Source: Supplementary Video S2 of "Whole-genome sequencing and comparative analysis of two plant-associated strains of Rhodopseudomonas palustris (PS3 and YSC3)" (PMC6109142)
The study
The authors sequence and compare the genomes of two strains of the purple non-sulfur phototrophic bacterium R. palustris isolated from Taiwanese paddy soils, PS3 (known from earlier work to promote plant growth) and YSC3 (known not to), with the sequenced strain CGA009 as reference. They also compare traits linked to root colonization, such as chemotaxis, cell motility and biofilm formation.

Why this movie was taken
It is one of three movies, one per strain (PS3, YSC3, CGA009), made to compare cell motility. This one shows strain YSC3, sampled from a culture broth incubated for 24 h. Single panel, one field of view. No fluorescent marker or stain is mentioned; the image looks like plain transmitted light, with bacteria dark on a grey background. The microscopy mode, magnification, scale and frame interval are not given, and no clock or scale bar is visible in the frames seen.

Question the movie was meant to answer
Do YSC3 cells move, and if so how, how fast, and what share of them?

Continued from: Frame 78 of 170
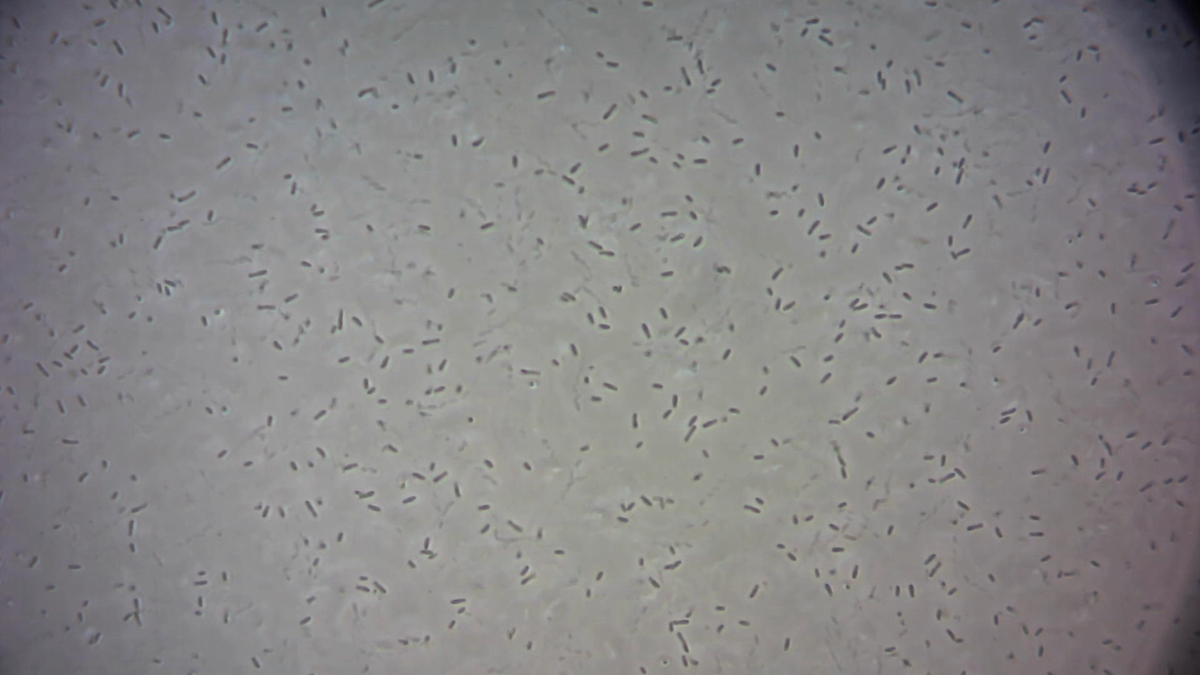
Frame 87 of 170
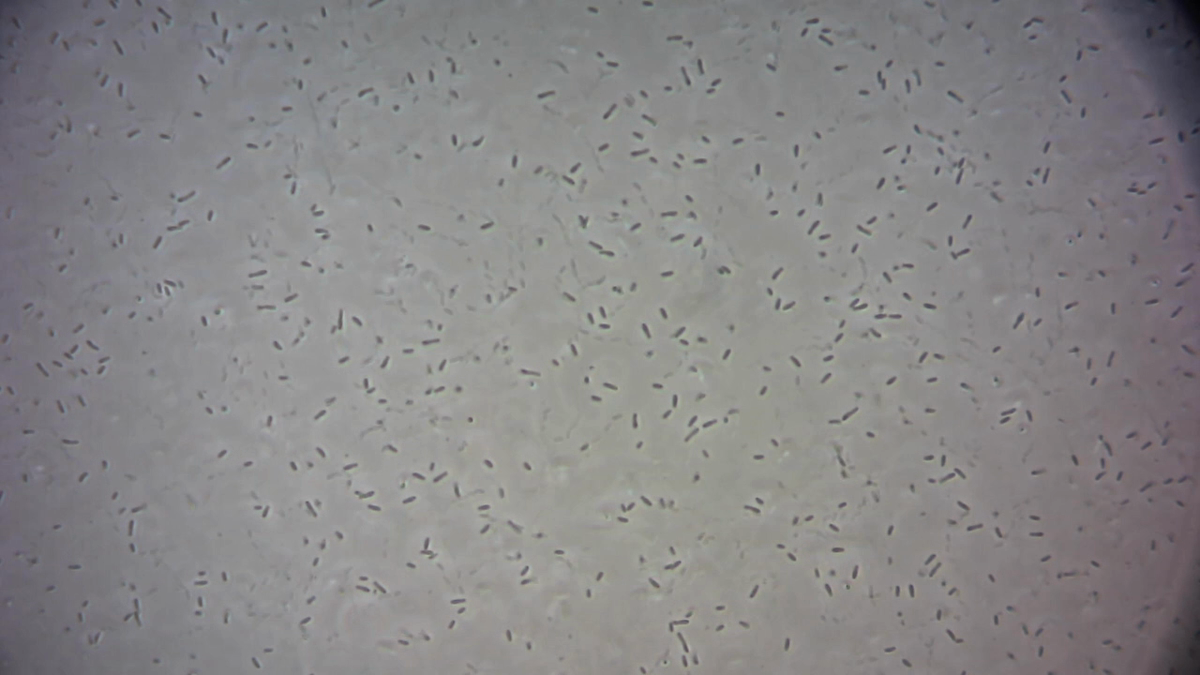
YSC3's motile cells continue to move among settled rods, and their trails renew locally while the neighbouring cells stay put. On the left, a long, nearly straight trail develops beside a fixed pair and lasts several frames, while short, crooked ones appear around two near-parallel rods lower down. Those rods keep their places and angles, so swimmers are probably passing close by, perhaps at another depth, rather than pushing or detaching them. Since each trail strings together a cell's last few positions, long trails come from the faster, straighter swimmers and short, crooked ones from slower or turning cells.

The end-to-end chain remains unchanged, again favouring a stable link or firm attachment of each member.

The bent form right of and below centre is now less distinct because several small moving cells cross it. Its lower rods stay in place beneath this traffic, so it is still best read as a held group overlapped by swimmers. There is still no clear net settling or release.

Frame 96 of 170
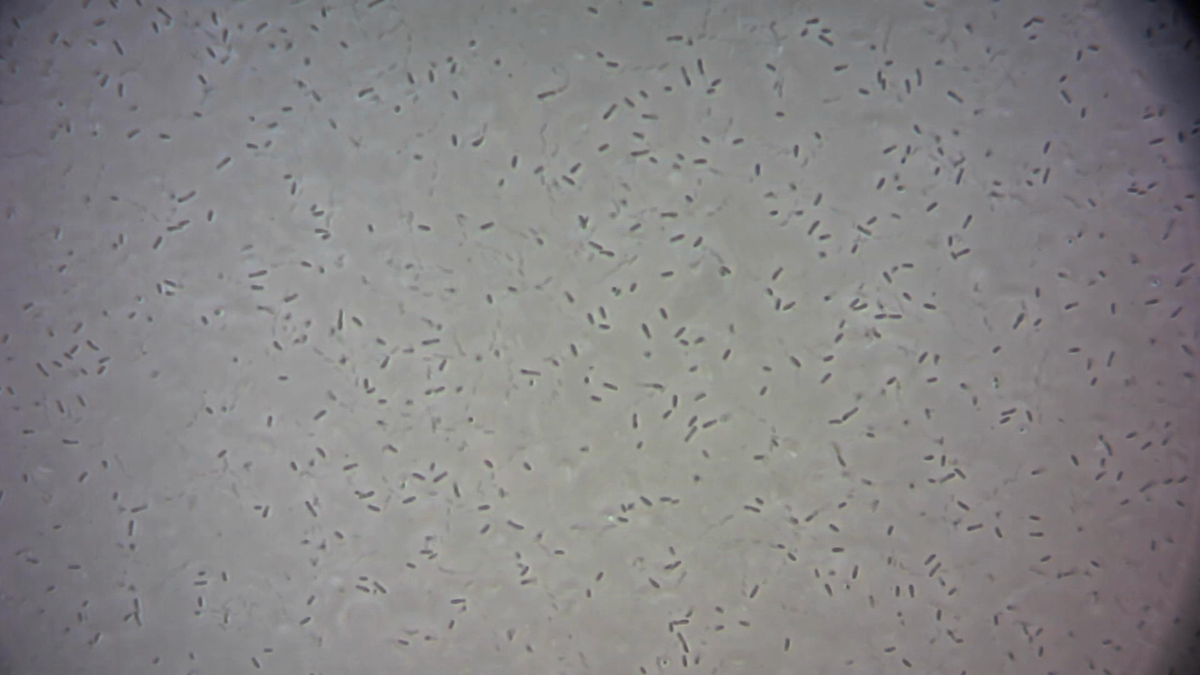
YSC3's swimmers keep passing among settled rods, again without a common heading. On the left, a faint, nearly horizontal trail lies beside a short row of rods for several frames and then largely fades, while small, crooked trails appear around a pair farther left. The rods in both places keep their positions and angles, so passing swimmers still explain these changes better than detachment.

Above and left of centre, one cell shows as a small, star-like smear rather than a crisp rod. It is spinning on the spot: its angle changes at every refreshed image while its centre circles a fixed point, always in the same apparent sense, with a turn taking about five images. This is what a tethered cell with a running flagellar motor looks like; images this widely spaced could hide a faster spin. Brownian motion would not keep to one sense for so long.

Right of and below centre, the bent form is distinct again at the same spot once the swimmers that crossed it have moved on. That supports a held group or joined pair, though attachment by an adhesive pole is not shown.

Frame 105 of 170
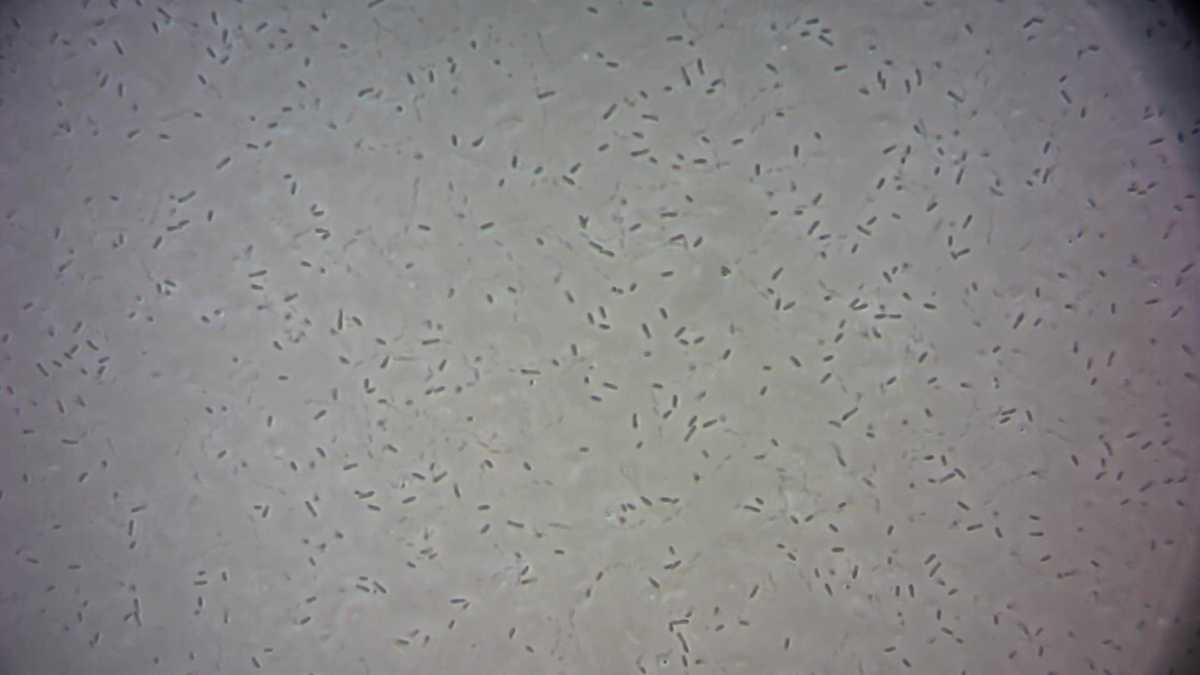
YSC3's swimmers keep threading between settled rods, and one settled cell now leaves. Left of and above centre, a short rod that had lain sharp and still on its own is gone by the end of the interval, having vanished between two successive images near frame 100. Its contact with the glass evidently failed, probably as its flagellum pulled it off, although a change of depth would also remove it from view. Most other rods hold firm, so this is a single loss.

Below and right of centre, a long oblique trail clears within a few frames, then crooked, partly looping trails gather around rods that keep their places and angles. Several crossing paths could produce such loops, but some single swimmers do travel in closed curves, as known in other flagellated bacteria close to glass (PMC5155295). A nearly straight trail also appears beside the small bright-edged cluster, so path shapes differ even among neighbours.

The star-like cell above and left of centre keeps spinning in place and did not leave. Near the centre, a smear beside a fixed rod shrinks to a short form, probably a held cell slowing or one uncovered as a swimmer left. The bent form persists.

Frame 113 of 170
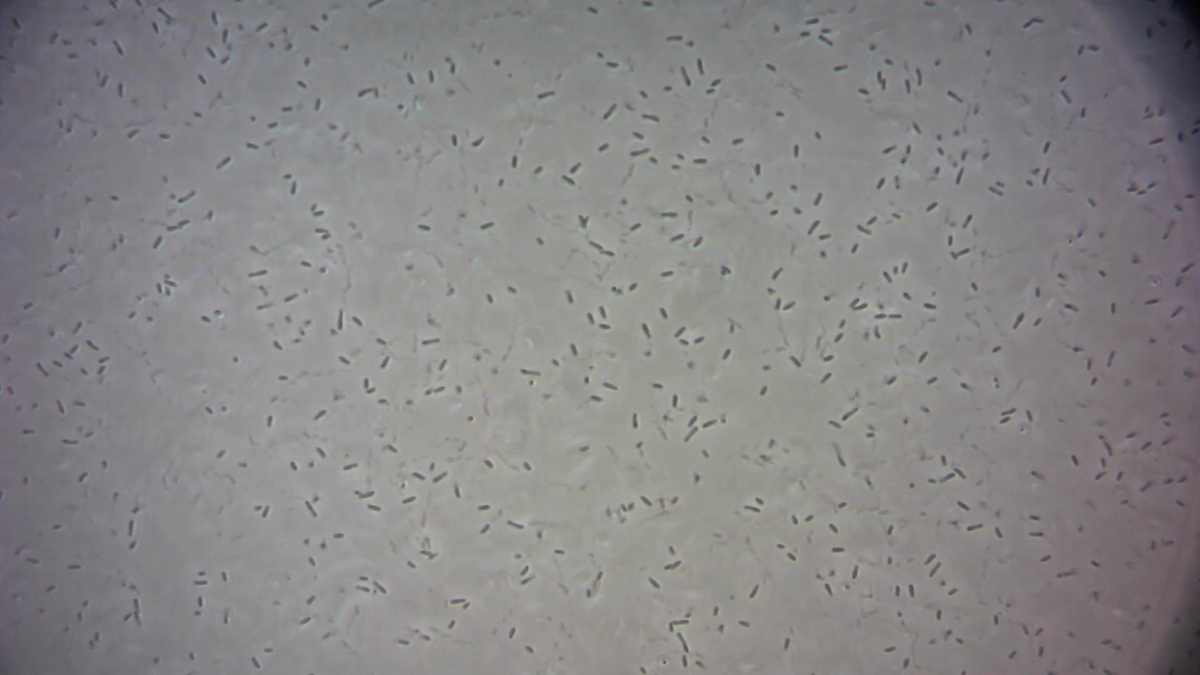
YSC3's swimmers keep renewing their trails among mostly fixed rods, while a cell on the left begins to turn on its attachment. The lower rod of a near-parallel pair fades from its level position because it is swinging round: it goes from level through oblique toward upright at the same spot, while its partner keeps position and angle. Another rod lies just below it. This is a weakly or singly attached cell pivoting on one end, not a release, and its steady turning in one sense points to its flagellar motor.

Nearby, a long wavy trail appears late, reaching toward an upright rod that stays put, so a passing swimmer is again likely. A fan of three short rods keeps its arrangement after a trail above it vanishes. A small, curved group keeps a shifting outline because several of its short cells turn on their own spots without going anywhere. They are probably loosely held or tethered, with swimmers passing through.

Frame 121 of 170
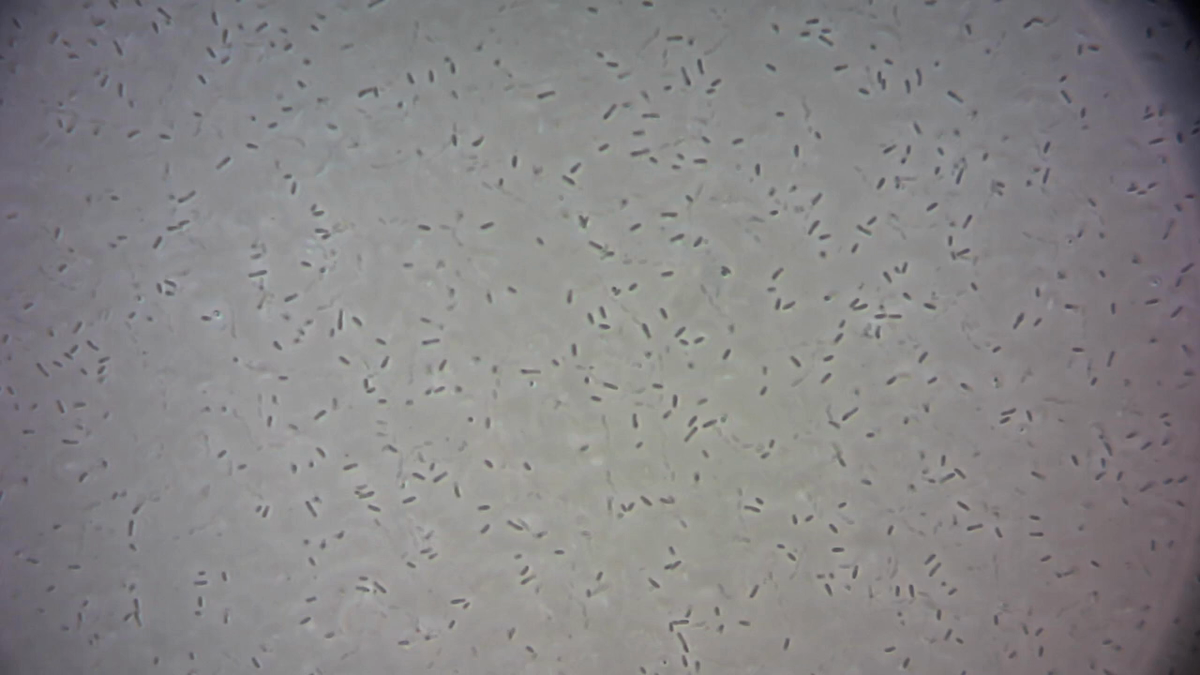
YSC3's swimmers keep passing among settled rods, and the cell pivoting on the left continues to turn. The long wavy trail that reached toward an upright rod disappears within a few frames while the rod stays put, which again favours a passing swimmer. A new, faintly curved trail then appears beside the small bright-edged cell, which also holds its place.

Below the fixed, nearly level rod, the pivoting cell changes angle at almost every image around the same spot, so it reads as level, smeared or upright in turn. It is probably tethered at one pole with its motor running. A second rod just beneath it also swings. Above the level rod, two short cells have come in and lie close together at changing angles; they have not clearly attached.

The small, curved group nearby looks clearer, as the trails through it thin out and leave a few compact cells that still turn in place. Most other settled rods keep their angles, so there is no sign of a wider release.

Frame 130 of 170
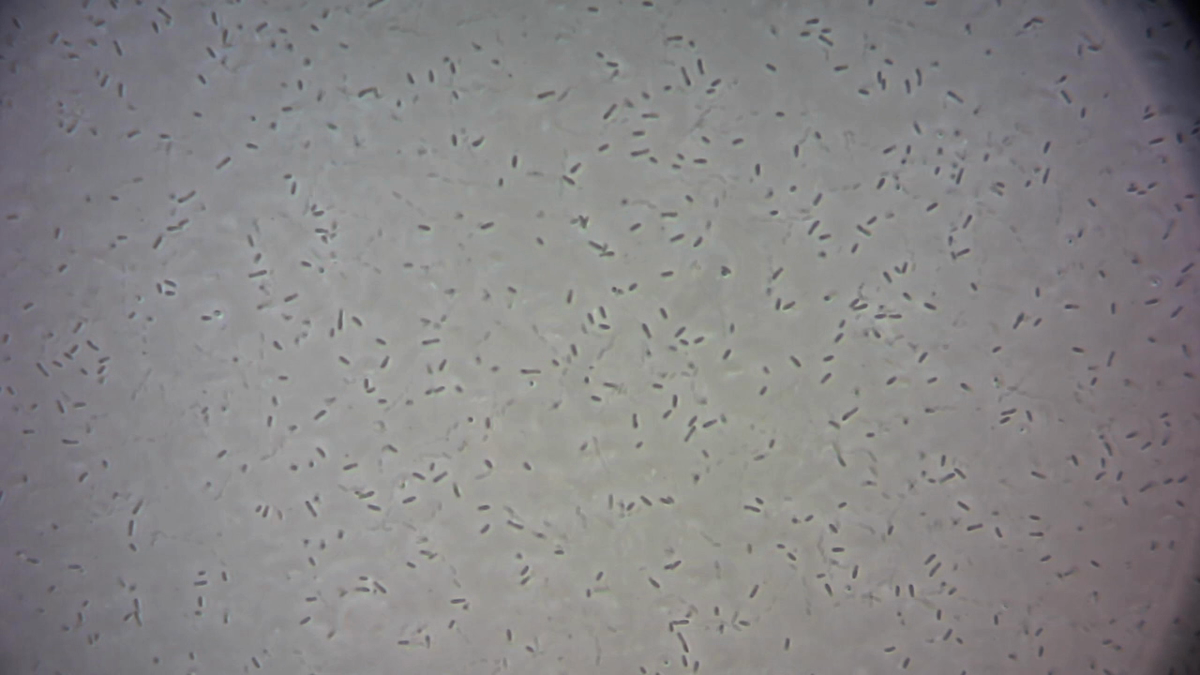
YSC3's swimmers keep moving through the settled population, and a few cells on the left linger at the glass without holding firm. Just above a fixed, nearly level rod, two short cells become sharper over several frames but go on changing angle and shift slightly, so they are loosely held or dwelling there rather than settled. Below the same rod, the tethered cell keeps turning in one sense. In the nearby small group, hazy shapes give way to several compact cells in a loose column, with small differences still visible between frames. This group has both gained and lost distinct members, which fits loose contact and passing traffic better than a stable cluster.

The curved trail beside the bright-edged cell fades while that cell stays, and the crooked trail near a pair of rods farther right also clears without moving them. Both again favour passing swimmers. Most settled rods hold firm, so any exchange with the fluid appears local and slight.

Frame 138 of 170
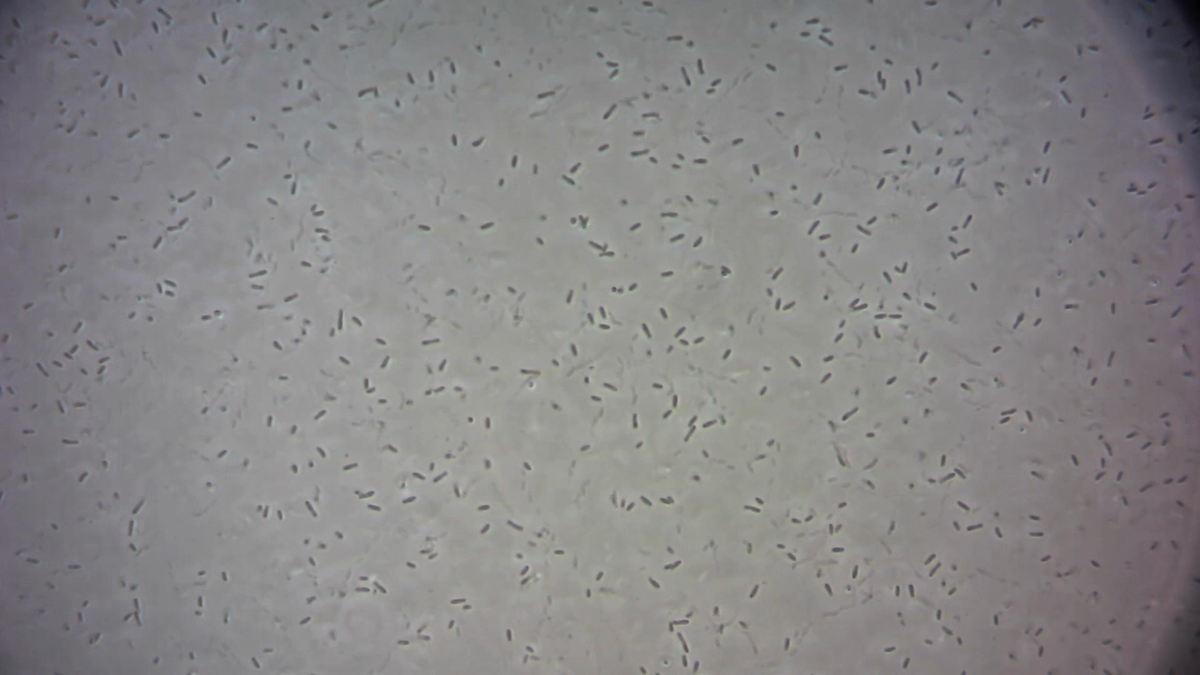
YSC3 still mixes fixed and swimming cells, and the cells lingering on the left behave in two opposite ways. Above the nearly level rod, the two short cells go on changing angle, so they lose their crisp outlines and show as broken, wavy smears while that rod keeps its place and angle. They remain loosely held at best.

Just below the same rod, the cell that had been turning on its tether stops: it swings to nearly level by about frame 136 and then lies still as a thin, level rod to the end. Its motor may have paused or stalled, or a second part of the body may have touched down, which would hold the cell flat on the glass. In the loose column nearby, the rods stay roughly in place while a wavy trail appears alongside, again suggesting passing traffic. Contact with the surface thus ranges from pivoting to firm, most rods remain firmly fixed, and no net exchange is clear.

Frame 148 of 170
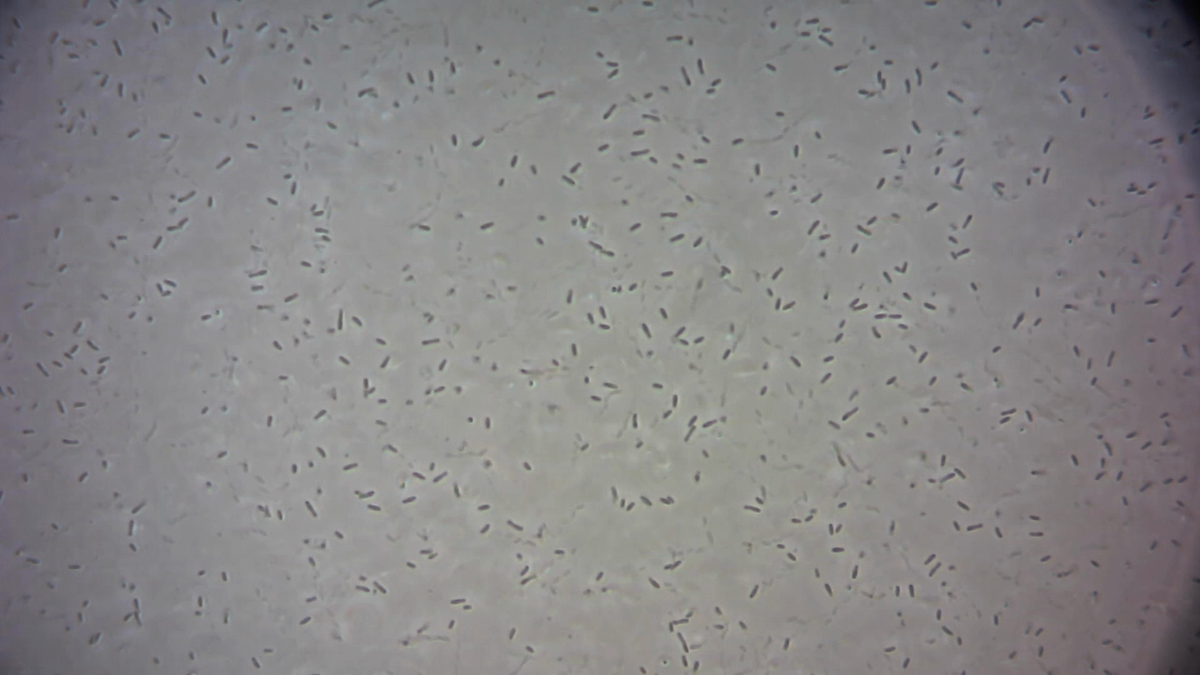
YSC3's swimmers keep passing through the settled population, and the small crowd above the nearly level rod on the left breaks up. More short cells join the first two there, up to about four jostling at changing angles, and then most go between about frames 144 and 148. Their smears thin out over a few more frames, partly as leftover blending, while the rod beneath keeps its place and angle. They were probably motile cells dwelling briefly at the glass and swimming off, though moving out of focus would look the same. One cell remains just above the level rod, slanted and sharpening. Below that rod, the formerly turning cell still lies nearly level.

In the loose column nearby, the wavy trail gives way to a straighter one along its outer side, and most column members stay in place, again fitting passing traffic. Above the centre, a new long, wavy trail reaches a settled rod without displacing it. The bent form right of and below centre persists, so it still looks like a held cell or joined pair. Exchange with the fluid remains local.

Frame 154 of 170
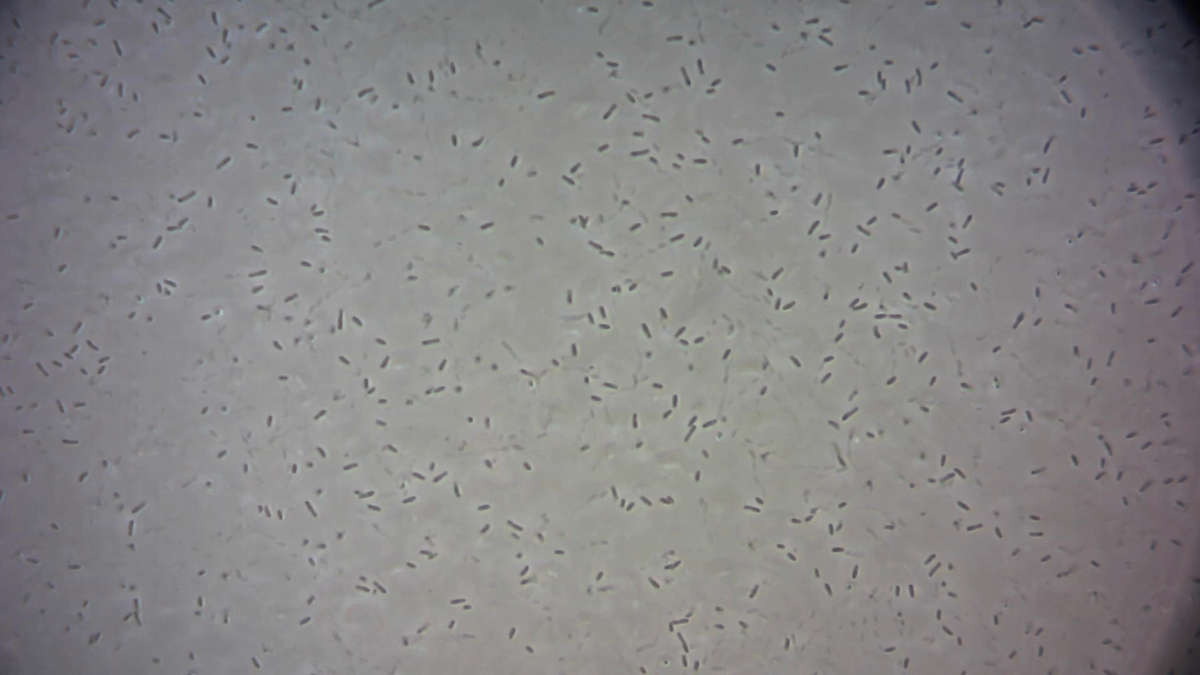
YSC3's swimmers keep moving among settled cells that are mostly unmoved. The long wavy trail that reached a settled rod above centre has gone while the rod remains, so that cell was probably passed or briefly touched rather than pulled free. On the left, a single slanted rod now lies sharp and still just above the nearly level rod, where several cells had been jostling, so one of them may have attached. The straighter trail beside the loose column thins over several frames and clears, leaving its compact members largely in place; the trail was therefore probably separate traffic, not a column member leaving.

Below the column, a crooked trail appears abruptly and then fades slowly. The slow fade comes from the blending of images, so it does not show a swimmer lingering or circling there. Small smears beside the upright rod change shape while that rod holds still, which could be loosely held neighbours turning or more swimmers passing. The bent form right of and below centre persists. I see no wider settling or release.

